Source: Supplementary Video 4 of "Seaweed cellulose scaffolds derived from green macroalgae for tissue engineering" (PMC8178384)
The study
The authors strip the cells out of two green seaweeds, Ulva sp. (porous) and Cladophora sp. (fibrous), seed the remaining cellulose with mouse NIH3T3 fibroblasts, and follow the cells in culture for weeks.

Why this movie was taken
It is the live-imaging record for the Cladophora scaffold, about six weeks after seeding (supplement: day 42; main text: day 40). The fibroblasts stably express GFP-actin (green). This version shows only the cell channel; the scaffold, imaged by reflected light, is in the companion movie and is not displayed here. Single panel, confocal time-lapse, 20x, shown in a tilted 3D view with a software grid and ruler. Seeding was probably 20 × 10³ cells/µl (the supplement prints per mL). 35 frames; scale bar 80 µm. The printed clock runs from 0 to 34 s, one second per frame, which may be a software default; the paper gives no frame interval.

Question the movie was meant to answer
What shape are the fibroblasts on this scaffold after weeks in culture, and what, if anything, do they do over time?

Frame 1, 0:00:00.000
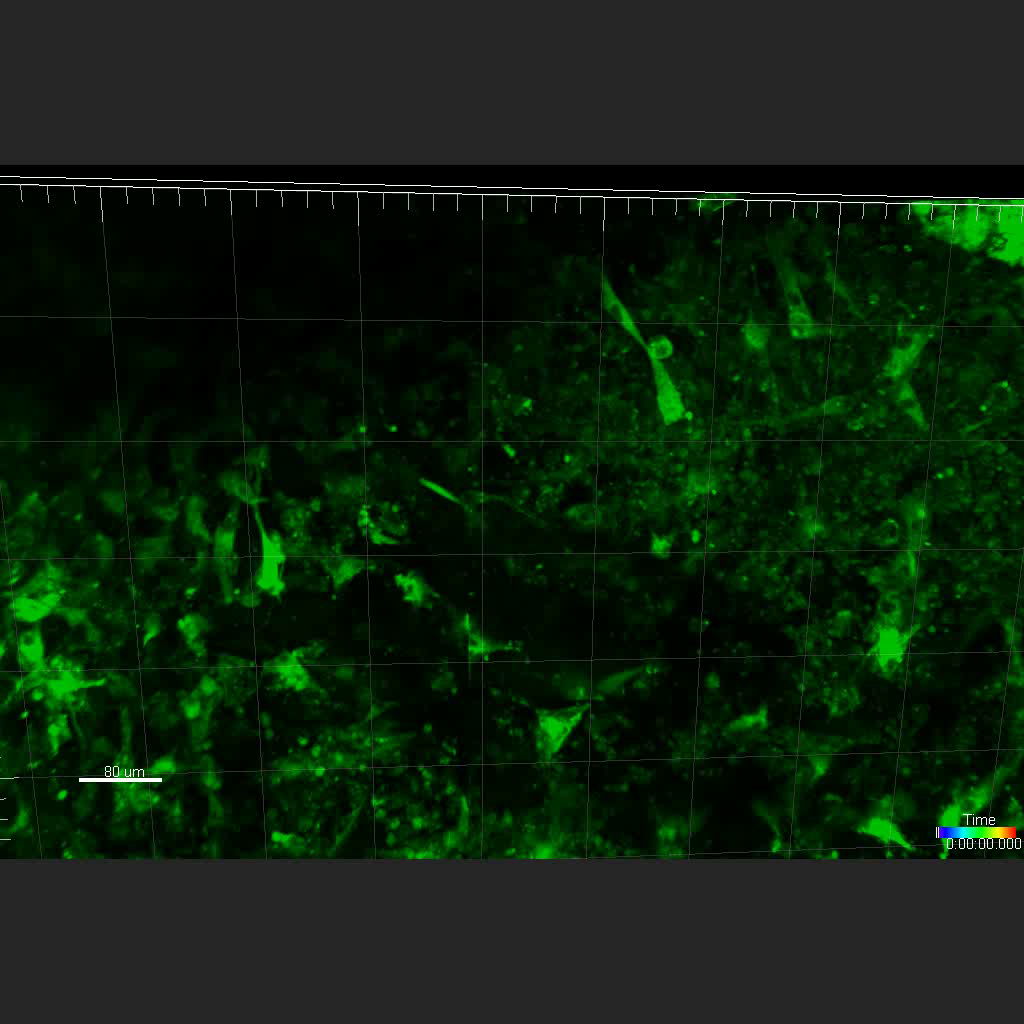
Mouse NIH3T3 fibroblasts are living on cellulose walls left after Cladophora's own cells were removed. Mammalian cells have no integrin ligand in plain cellulose, yet NIH3T3 cells adhere and form stress fibres on uncoated apple cellulose [PMC4026483], probably through adsorbed serum proteins and matrix they have secreted, such as fibronectin. On such footholds, actin polymerization pushes protrusions outward while actomyosin pulls against adhesions, so a cell's shape reflects where it can grip. GFP-actin reports both filaments and soluble monomer, so it fills whole cell bodies, and brightness also depends on expression and cell thickness.

After about six weeks the population is mixed. A spindle shape stretches roughly 150 µm, thin at one end and broad at the other; with a ring at its waist, it may be one cell or two end to end. Another cell has a compact body drawn into a narrow tail, and both look polarized and under tension. Triangular and star-shaped cells have several short points, as if anchored at multiple sites. Small rings of signal suggest rounded cells with cortical actin, either weakly attached, dividing or dying. The abundant fine puncta could be fragments of dead cells, shed membrane or thin protrusions cut by the optical sections.

The cells point in various directions, but with the fibres hidden, guidance cannot be judged. The coming frames test whether these shapes are stable anchorage or active migration.

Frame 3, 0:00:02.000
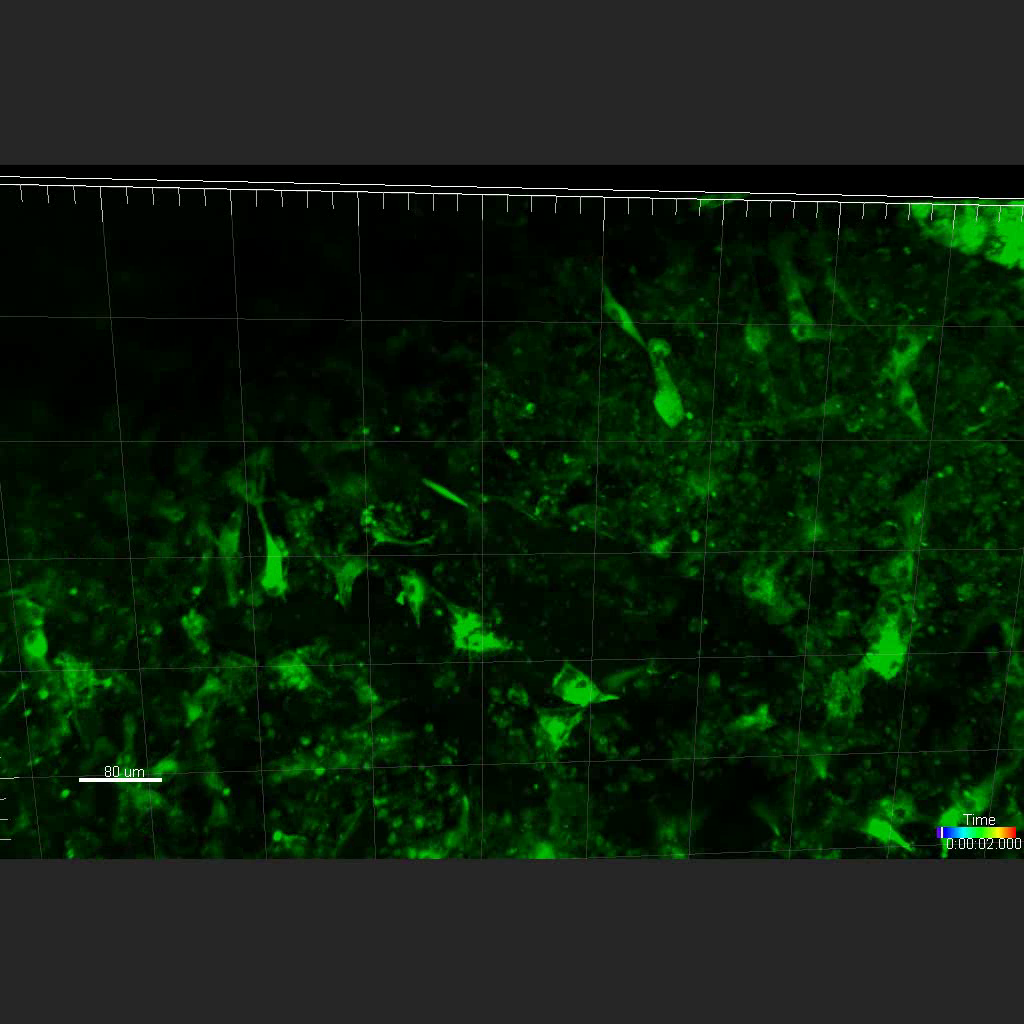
The fibroblasts appear to rearrange all at once in the second step, and a change in imaged depth explains this better than crawling. The companion movie shows the cellulose itself changing most in that same step, and walls without living cells cannot crawl. A well-spread cell with dark, probably nuclear, areas now lies beside the triangular cell, where only a faint blur lay before, as if it had come into focus. A small angular patch nearby becomes a broad cell body, starting in the first step, while signal in the cluster at the left edge drops. Cultured fibroblasts usually move about a micrometre per minute or less, so tens of micrometres could not fit in one second of the printed clock either.

The long spindle shape and the narrow-tailed cell keep their places and axes, consistent with adhesions bearing tension. The spindle's broad end changes from blunt to tapered, as if its edge had partly retracted, although a new optical section through the same cell would look similar. Nothing in this interval therefore measures motility. Displacement or protrusion that continues while the cellulose looks steady would be better evidence.

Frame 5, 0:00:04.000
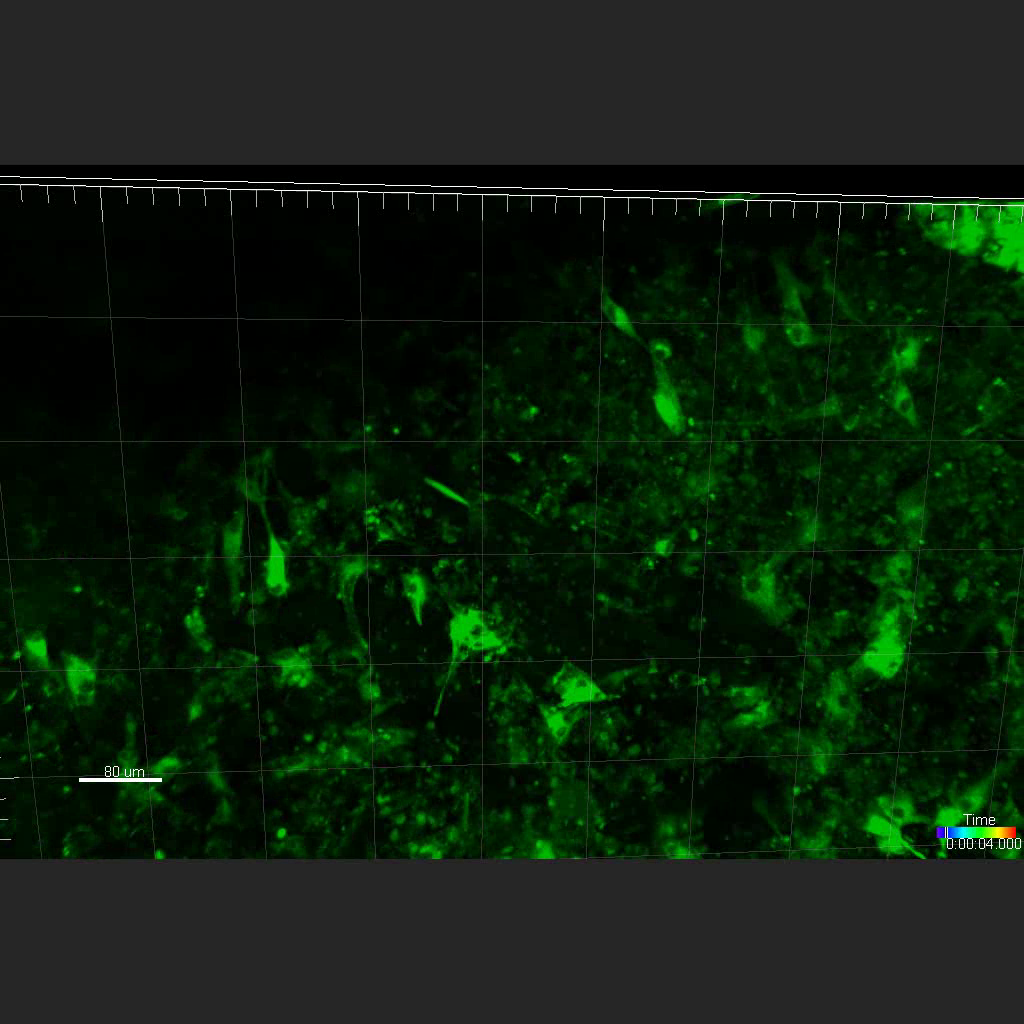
Several fibroblasts come into fuller view, and much of this is probably the imaged depth settling rather than rapid remodelling. The broad central cell now shows a ragged, spiky margin, perhaps retraction fibres or ruffles, and a thin process roughly 60 µm long appears from its opposite side over two steps. A slender cell beside it gains a long process in exactly these steps, while the narrow tail farther left dims and a ragged cell at the left edge looks compact. Unrelated cells changing together argue against separate actin-driven extensions, and in the companion movie the cellulose is also still changing. The processes are probably real parts of these cells, but they may have been in place before the focal plane reached them.

The triangular cell and its spread neighbour now touch or overlap. The narrow-tailed cell's body stays put even as its tail weakens, so the dimming need not mean that its anchor has let go.

Motility thus remains undecided, and the frames give no measure of the real interval between them.

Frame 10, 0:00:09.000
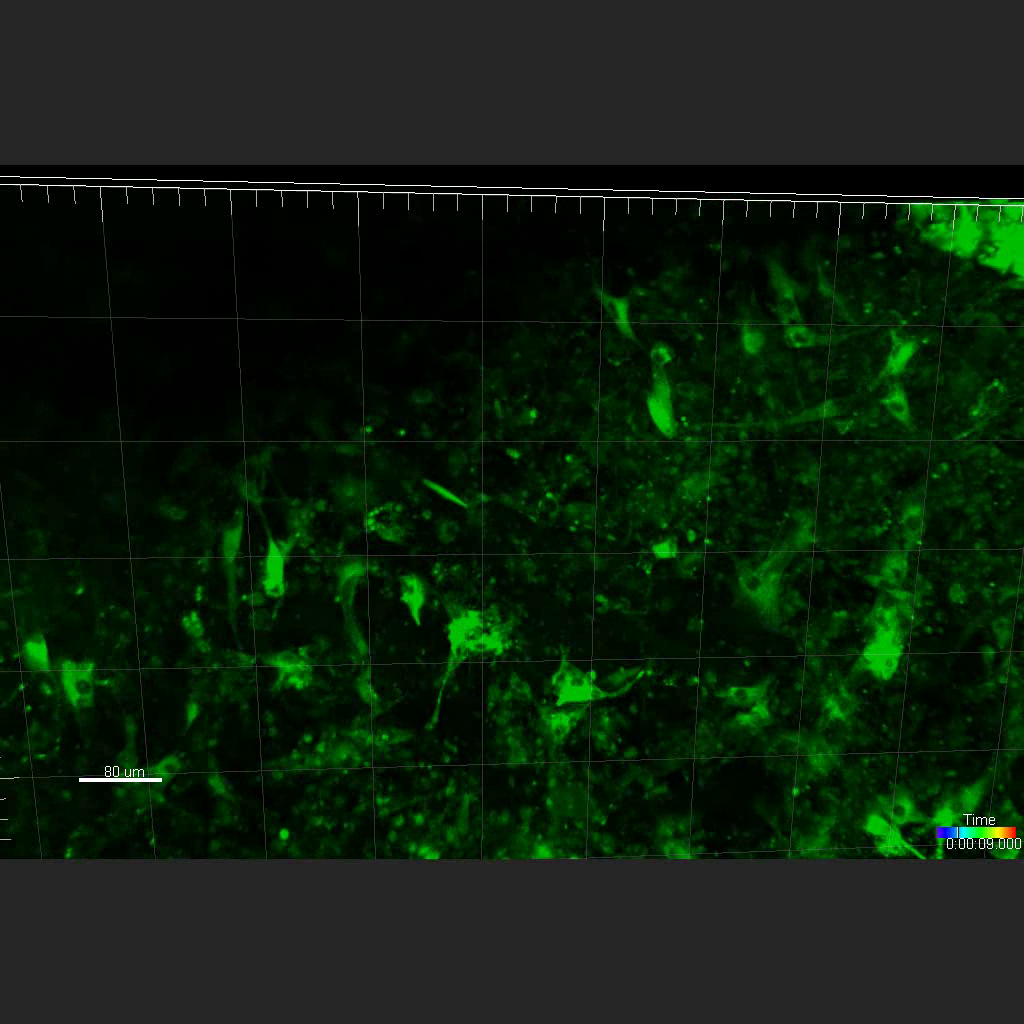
The fibroblasts now give firmer evidence of active reshaping around fixed footholds: the cellulose in the companion movie looks nearly steady, yet individual margins still change. The spread cell beside the triangular one grows a curved process from a short point, reaching roughly 30 µm farther, mostly in the last two steps. Its nucleus and body hardly shift, so this is probably local actin-driven protrusion against retained adhesions. Small rounded bumps come and go at its margin and could be blebs or passing debris.

The central cell keeps its long process, which thickens at the base and reaches slightly farther, consistent with an anchored structure. The slender cell nearby also keeps its long process.

Right of centre, the broad, dim cell with a dark, probably nuclear, area develops streaked extensions while its nucleus stays nearly in place. These may be actin bundles aligned along tension, or folds in a spreading sheet; GFP-actin at this resolution cannot distinguish them. The upper half of the long spindle now has its own angular body and tapered ends, which favours two cells lying end to end. A small focus drift may sharpen some outlines, but the changes are gradual and differ between cells.

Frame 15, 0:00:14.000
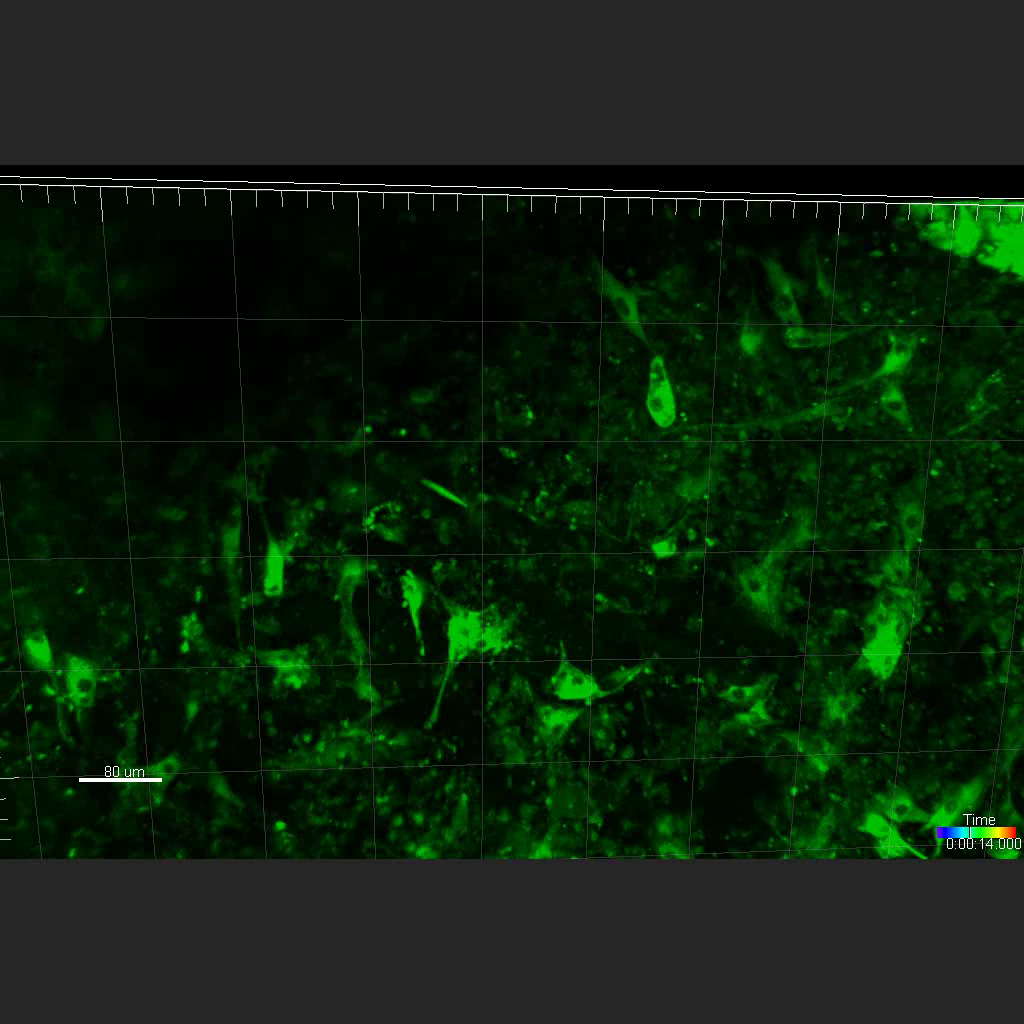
The fibroblasts keep stretching and redrawing their outlines around largely fixed positions, and several become more clearly polarized. The small cell beside the central one draws its short point into a thin, beaded tail about 25 to 30 µm longer, mostly in the last two steps, while its opposite end turns knobbly. That fits either a new protrusion or a body pulling away from an anchored rear; its small displacement cannot decide between them. Near the right edge, a bright cell brightens and lengthens a slender process to roughly 70 µm, toward a long horizontal cell.

Toward the upper right, a bright elongated cell and the ring at its tip resolve into one teardrop with dark, probably nuclear and vacuolar, areas, so that ring was probably part of this cell rather than a separate rounded one. Its upper neighbour lengthens into a spindle reaching toward it. The spread cell keeps its curved process, but a dark gap now separates it from the triangular neighbour below, so their earlier contact was transient or only apparent overlap.

Faint haze appears abruptly in the emptier region, so a slight depth shift may sharpen some outlines. The cellulose in the companion movie barely changes, however, and the progressive growth of these processes is harder to explain that way.

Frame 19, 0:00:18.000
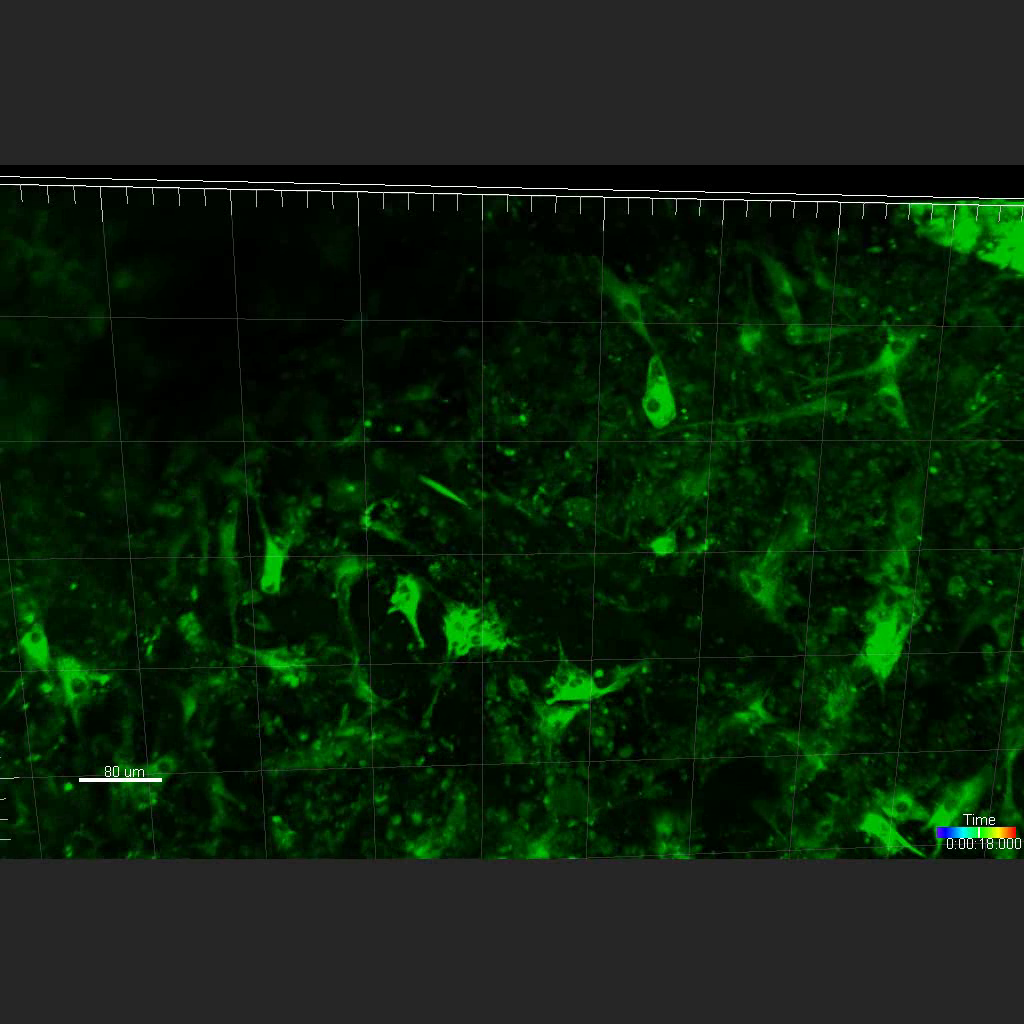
The central fibroblast seems to lose its long process, but this probably reflects another change in imaged depth more than a withdrawal. The process is thick for one step, thins in the next, then becomes a faint, broken strand, while its far end stays in place. In those same steps the slender cell beside it loses most of its own process, the narrow tail farther left brightens, and the companion movie shows the cellulose image changing more than at any time since the opening steps. A real withdrawal, with actomyosin draining cytoplasm back toward the body, would not be expected to strike unrelated cells together.

Other changes unfold over several steps and look more like true motility. The small cell beside the central one broadens opposite its tail into a lobed head with dark, possibly vacuolar, gaps, while the tail tip hardly moves. The bright cell near the right edge pushes its slender process to nearly 100 µm and splits the tip into fine branches, as a protrusion exploring several footholds might. The spread cell's curved process begins to thicken.

At the left edge, one cell loses a trailing process as its neighbour puts out a short side projection. The narrow-tailed cell's body still holds its place.

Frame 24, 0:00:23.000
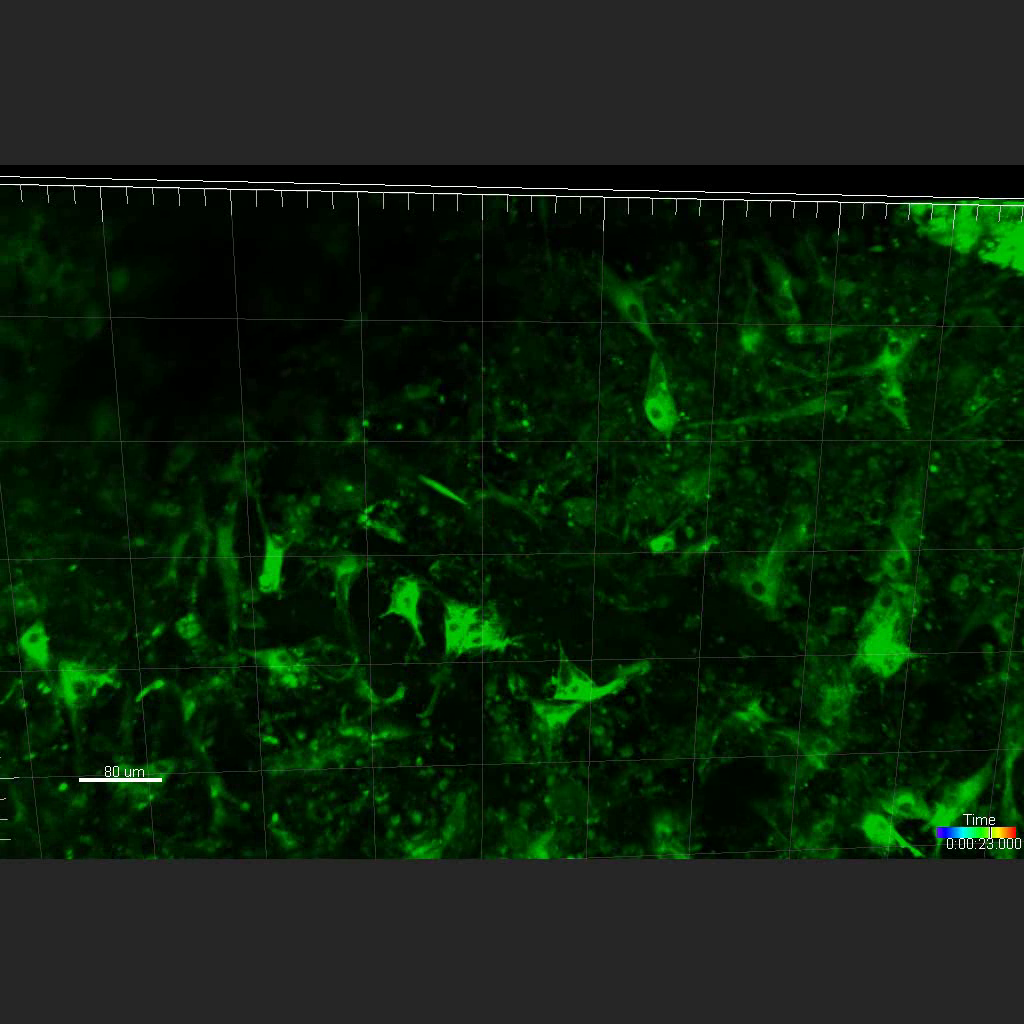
The fibroblasts are rebuilding their edges between fixed anchor points, and with the cellulose image steady again these changes are probably their own. The bright cell near the right edge extends its slender process to roughly 120 µm; one fine branch becomes dominant and approaches a small compact cell. In other cells in 3D matrices, such long, branched protrusions contain a microtubule core within cortical actin [PMC5893312], which may apply here.

The central cell changes from a knobbly mass into a more angular sheet with a straight side and a spiky opposite margin. Straight edges usually form where contractile actin is held taut between adhesions, so it looks well anchored rather than rounding up. The weak streak below it persists, and its far end bends toward a neighbouring slender cell, which meanwhile thickens an upturned foot.

The small cell beside the central one briefly shows a hooked, lobed head, then becomes triangular with a new side point while keeping its tail, so it pulls in several directions and hardly travels. The spread cell thickens its curved process into a broad arm, and the bright cell farther right widens at its base and flickers out a thin side spike. The teardrop cell's nucleus shifts several micrometres away from its spindle neighbour, and a short stub appears at its blunt end in the last step.

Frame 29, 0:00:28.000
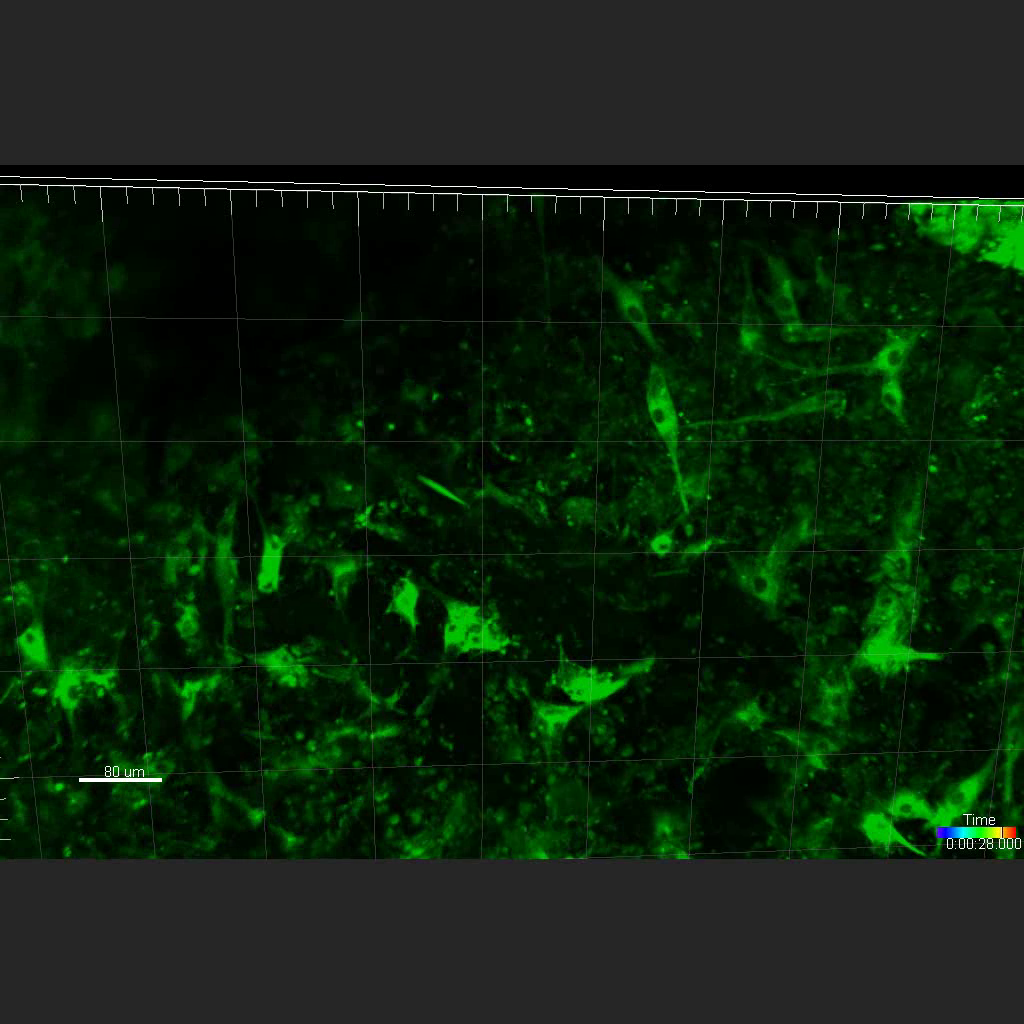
The teardrop fibroblast is repolarizing into a spindle. From its formerly blunt lower end it lengthens a thin process over the first four steps, then holds it at roughly 70 to 80 µm. The opposite end shortens and broadens, widening the gap from its spindle neighbour. Because the nucleus hardly shifts and the cellulose in the companion movie stays steady, this looks like new actin-driven reach rather than a tail left behind or a change of focus.

Near the right edge, the slender process of the bright cell meets the small compact cell in the first step and remains there, so the reach has become a lasting contact or overlap. It crosses a gap with little reflecting cellulose at the imaged depth, so a visible fibre is probably not its track. The bright cell farther right shoots out a side arm of about 50 µm by the second step, thickens it over the next two, then begins to shorten it, while its lower body flattens.

The small cell beside the central one shortens its tail and shrinks its side point, so those footholds were temporary. The central cell keeps its straight-sided sheet, supporting firm anchorage, while the streak below it dims but persists. The narrow-tailed cell keeps its body in place.

